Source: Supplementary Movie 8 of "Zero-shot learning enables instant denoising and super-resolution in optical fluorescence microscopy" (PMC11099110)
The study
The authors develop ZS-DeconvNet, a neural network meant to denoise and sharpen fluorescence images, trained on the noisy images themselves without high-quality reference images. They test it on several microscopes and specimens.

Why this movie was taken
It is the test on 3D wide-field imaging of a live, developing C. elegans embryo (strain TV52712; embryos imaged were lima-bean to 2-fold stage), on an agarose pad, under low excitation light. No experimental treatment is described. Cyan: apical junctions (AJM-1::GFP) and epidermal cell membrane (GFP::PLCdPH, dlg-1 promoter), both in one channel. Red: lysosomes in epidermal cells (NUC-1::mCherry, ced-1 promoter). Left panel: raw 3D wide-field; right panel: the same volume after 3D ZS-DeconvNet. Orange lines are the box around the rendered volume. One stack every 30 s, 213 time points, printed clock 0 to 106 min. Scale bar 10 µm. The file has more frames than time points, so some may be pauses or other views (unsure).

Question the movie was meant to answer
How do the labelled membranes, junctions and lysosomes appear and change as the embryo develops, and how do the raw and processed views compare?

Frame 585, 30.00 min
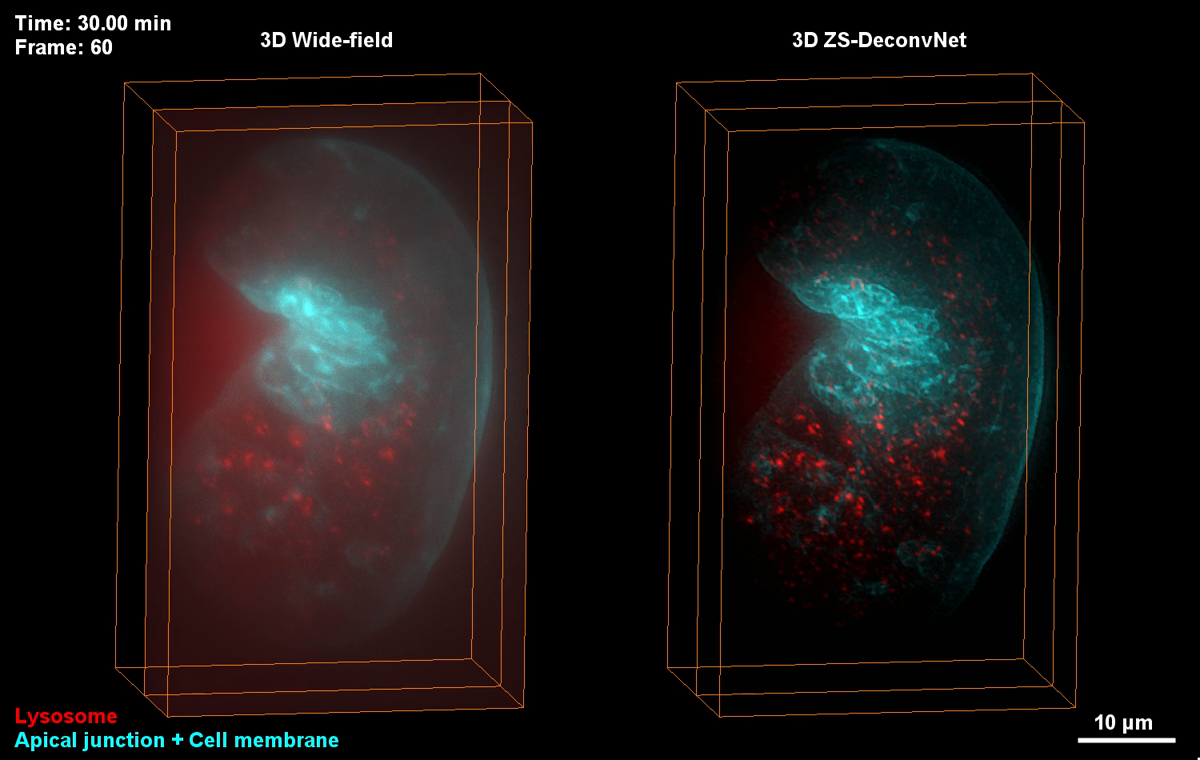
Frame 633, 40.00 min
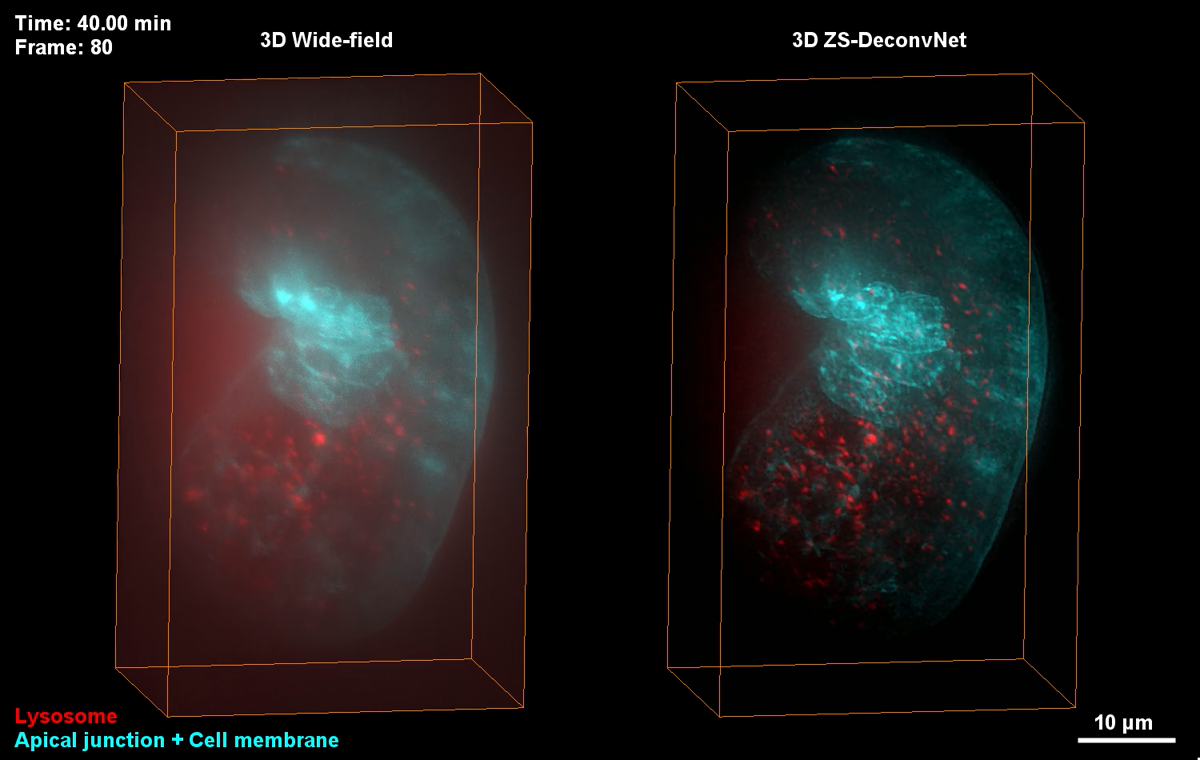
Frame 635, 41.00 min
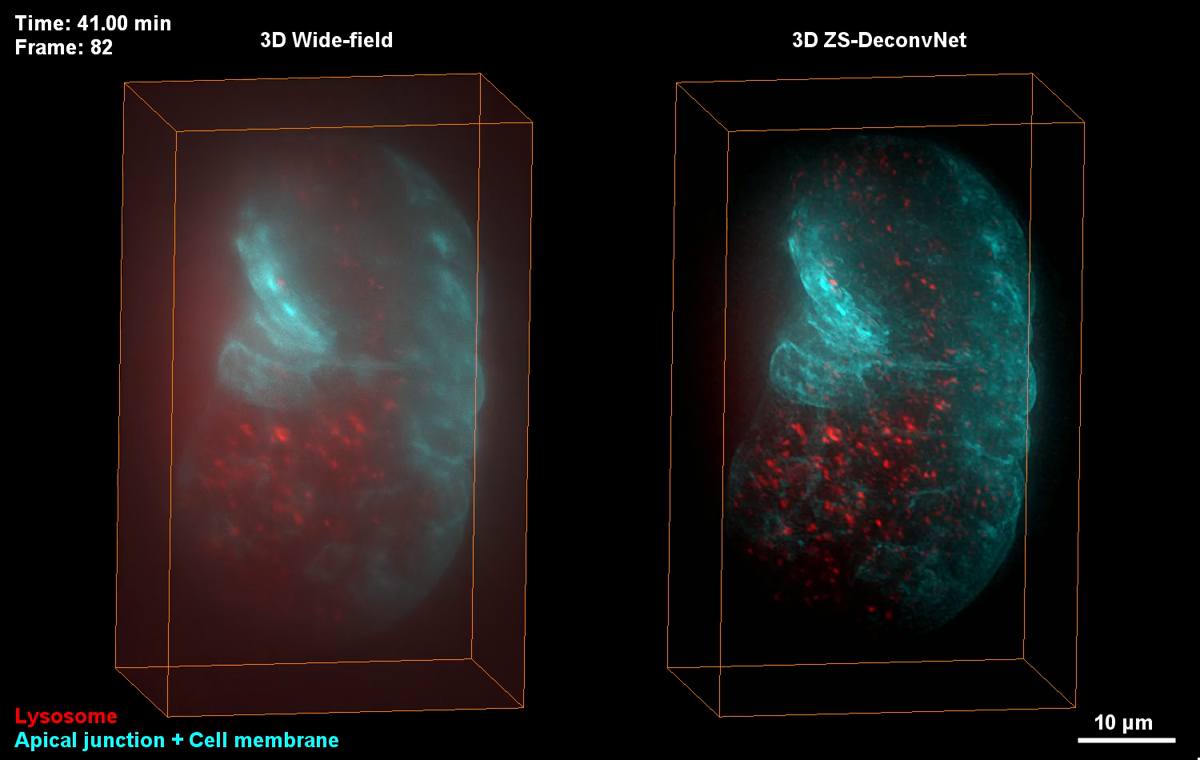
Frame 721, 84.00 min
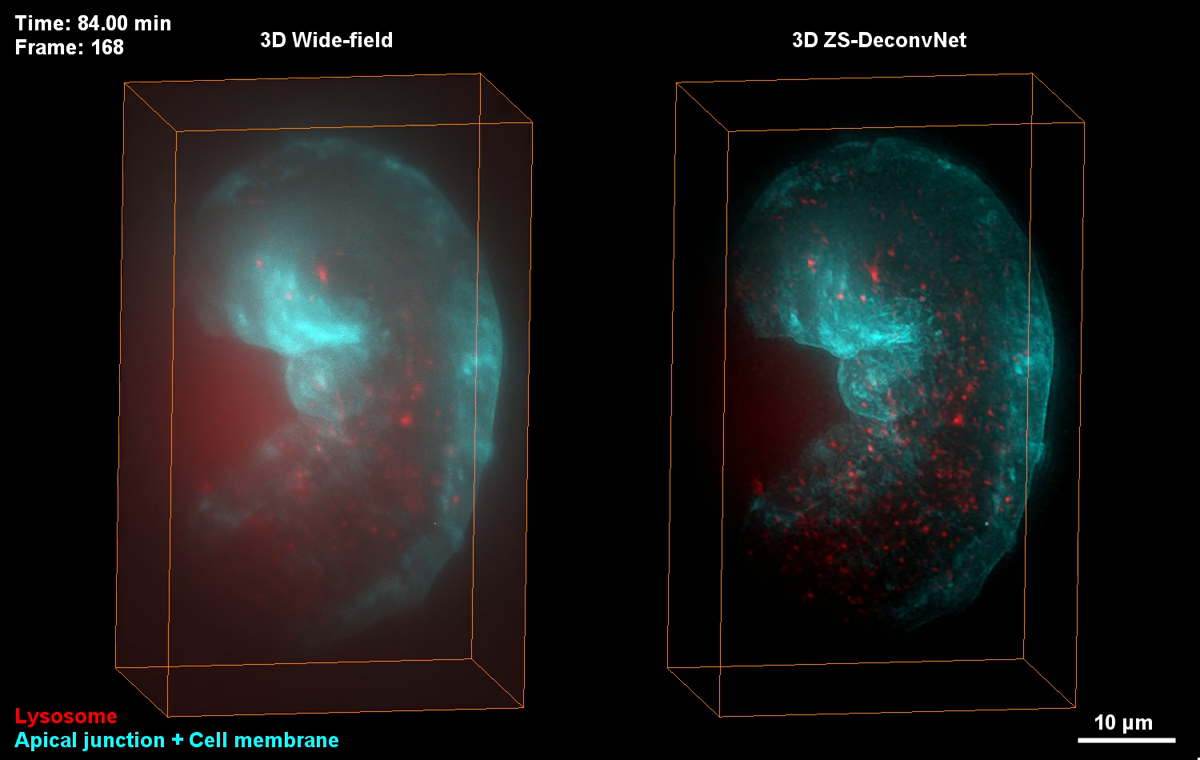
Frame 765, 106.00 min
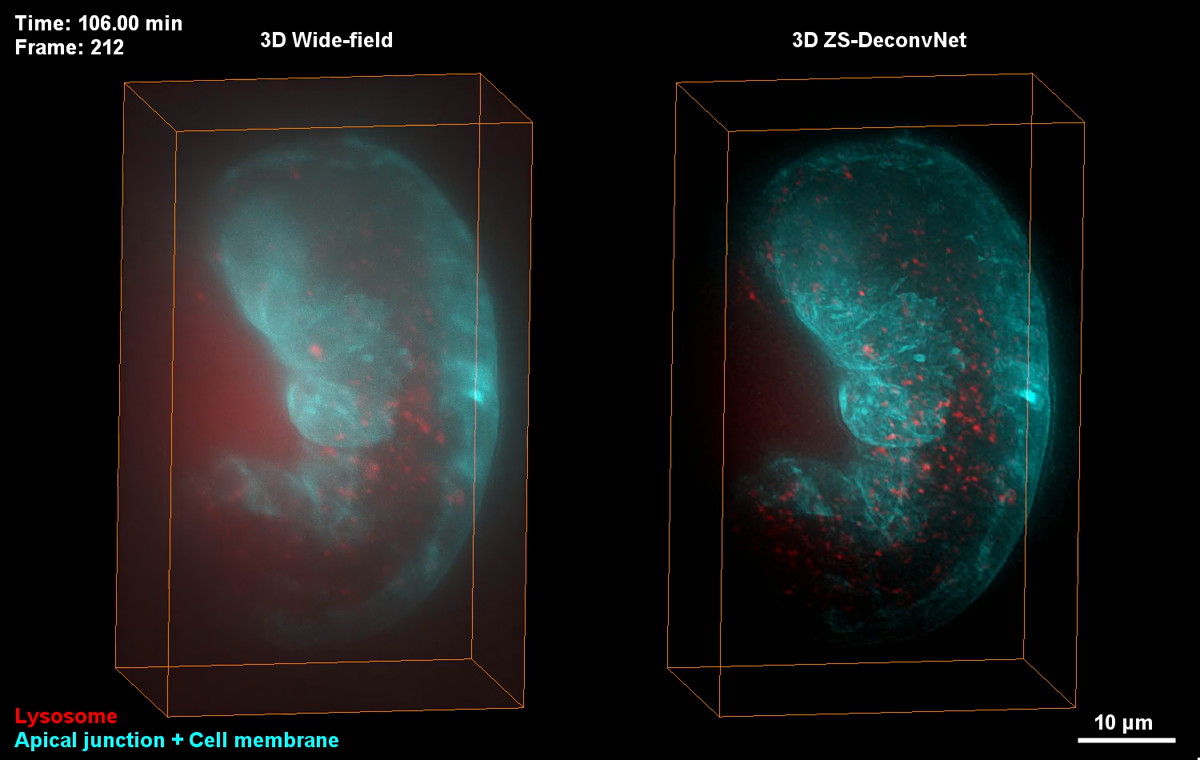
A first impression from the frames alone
Outer epidermis bulges repeatedly at the same sites, perhaps a transient humpback-like weakness. Seen: a small bulge at 41 min during the first abrupt movement, two rounded bulges at about the same level at 74, 77 and 81 min, and bulges again at 95 and 98 min, with a smooth outline in between. Established: embryos with weakened cadherin-catenin attachment of circumferential actin bundles develop dorsal humps during elongation, and early muscle contraction deforms the epidermis. Inference: the sheet buckles when muscle shortens the dorsal side. The fixed sites suggest a locally soft or poorly anchored stretch; that could be normal slack in newly fused hyp7, or a mild effect of the overexpressed junction and membrane markers or of light. The mechanism is uncertain.

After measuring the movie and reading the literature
A worm embryo's back crumples once it moves
In one worm embryo, the skin of the back buckled by up to about a micrometre in 9 of the 66 minutes sampled after sudden movements began and in none of the 41 before, and then smoothed out again; muscle pulling underneath is the likely cause but was not imaged.

The cause could not be tested: muscle was not labelled, there is one embryo, and my one direct measure of dorsal shortening did not support it. What can be said is about shape.

For its first 40 minutes this C. elegans embryo has a smooth back. Afterwards the dorsal epidermis, opposite the ventral cleft, repeatedly folds into rounded bumps separated by a notch. Notches of at least 0.7 µm, present in both raw and processed panels, occur in 9 of 66 sampled minutes from 41 min on and in 0 of 41 before. The deepest, at 77 and 81 min, reach 1.2-1.3 µm, and a minute later each is nearly gone. At 77 min the bumps lie further out than a minute later while the notch and the arc above lie further in, so the sheet truly folds. Since the raw panel shows it, the network did not make it.

Parts of the first description do not hold. The bulges at 95 and 98 min are weak; the outline often keeps a shallow waist between events; and the 41 min event is mostly the back straightening. The sites recur only in part: the upper bump sits in a narrow band in 8 of 9 events, the lower one in the 5 events from 70 min but none of the 4 earlier. These are image coordinates, so mid-egg geometry may explain them.

Movement is the likely driver. It jumps about fourfold at 41 min, notch deepening correlates with head displacement (r = -0.50, n = 76), and the dorsal arc flattens in 7 of 9 events. But only 5 of 9 events have clearly raised movement, 2 have none, the head went the other way at 61 min, and strong movement at 95-106 min gives weak folds. Muscle is known to begin twitching at about this stage and to deform the epidermis, and early embryos flip between dorsal and ventral coils. I therefore put ordinary contraction-driven buckling at about 60%.

A humpback-like weakness is less likely (18%): humps and sheath bulges in the mutants read about go with failed elongation or rupture, whereas here the folds fade and elongation continues. There is no unlabelled control. Motion within the 8.7 s stack cannot be excluded for single events.

The paper presents hypodermal fusion only. The nearest paper opened is a review of muscle acting on the epidermis; only the visible, reversible dorsal folding in one embryo is added. The literature search was limited to open abstracts and selected passages.

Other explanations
(1) A locally soft or poorly anchored patch, like a mild transient hump (background, marker overexpression or light): about 18%. For: upper site recurs in 8 of 9 events, lower in 5 of 5 from 70 min; a waist persists in quiet minutes; humps occur in catenin-compromised embryos. Against: bumps fade after 81 min, elongation continues, no rupture. No unlabelled control; sites could be mid-egg geometry. (2) Movement during the stack or projection: about 12%. For: two colours take 8.7 s, a union of displaced outlines can make corners, faint double outlines are visible. Against: recurrence, and 2 of 9 events with no raised movement. The z-slice views stop at 30 min, so it cannot be tested. (3) Damaged embryonic sheath: about 5%. Such bulges grow to rupture; these reverse. (4) Hyp7 fusion as sole cause, or rotation of the embryo presenting a different edge: about 4%. Fusion is shown at 1-13 min, long before the first strong notch; rotation was not separately measured. (5) Network artefact: 1%; 9 of 9 events are in the raw panel.

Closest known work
Nearest: PMC13072950 (opened, passages), review: muscle twitching from 1.7-fold is transmitted to the epidermis and locally displaces and bends actin. Same stage and likely cause; left as new is only the visible micrometre-scale, reversible folding of the dorsal outline in one embryo. PMC5821396 (opened, passages): hmp-1 mutants have humps on the back; differs, mutant body-shape defect. PMC8278231 (opened, passages): hmp-2 and sma-1;hmp-2 humps, some with rupture; differs in genotype and outcome. PMC5769628 (opened, passages): bulges at sheath lesions growing to rupture. PMC9448323 (opened, passages): dorsal-ventral flipping of early embryos; same movement, no epidermal outline in passages read. PMC11189629 (opened, passages): bending and torsion theory; smooth cylinder. PMC4395870 (opened, find returned no match; only abstract read). PMC4764590 (abstract only).

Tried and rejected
Fixed-threshold outline: swamped by brightness change; replaced by an edge path. Optical-flow dorsal strain: weak (r = 0.36 overall, 0.21 at 57-86 min) and of the wrong sign for shortening at 41 min. 46 min notch dropped because raw lacks it. Wider tracing window (y 290-540) dropped because its lower end was poorly traced even before movement. Third bump dropped as an event feature because it persists in quiet frames. Brightness not used as evidence of folding because smooth late frames are equally bright. Positive reference: the obvious bumps at 77 and 81 min; negative: minutes 0-40. No other movie shows this specimen, so none was opened.

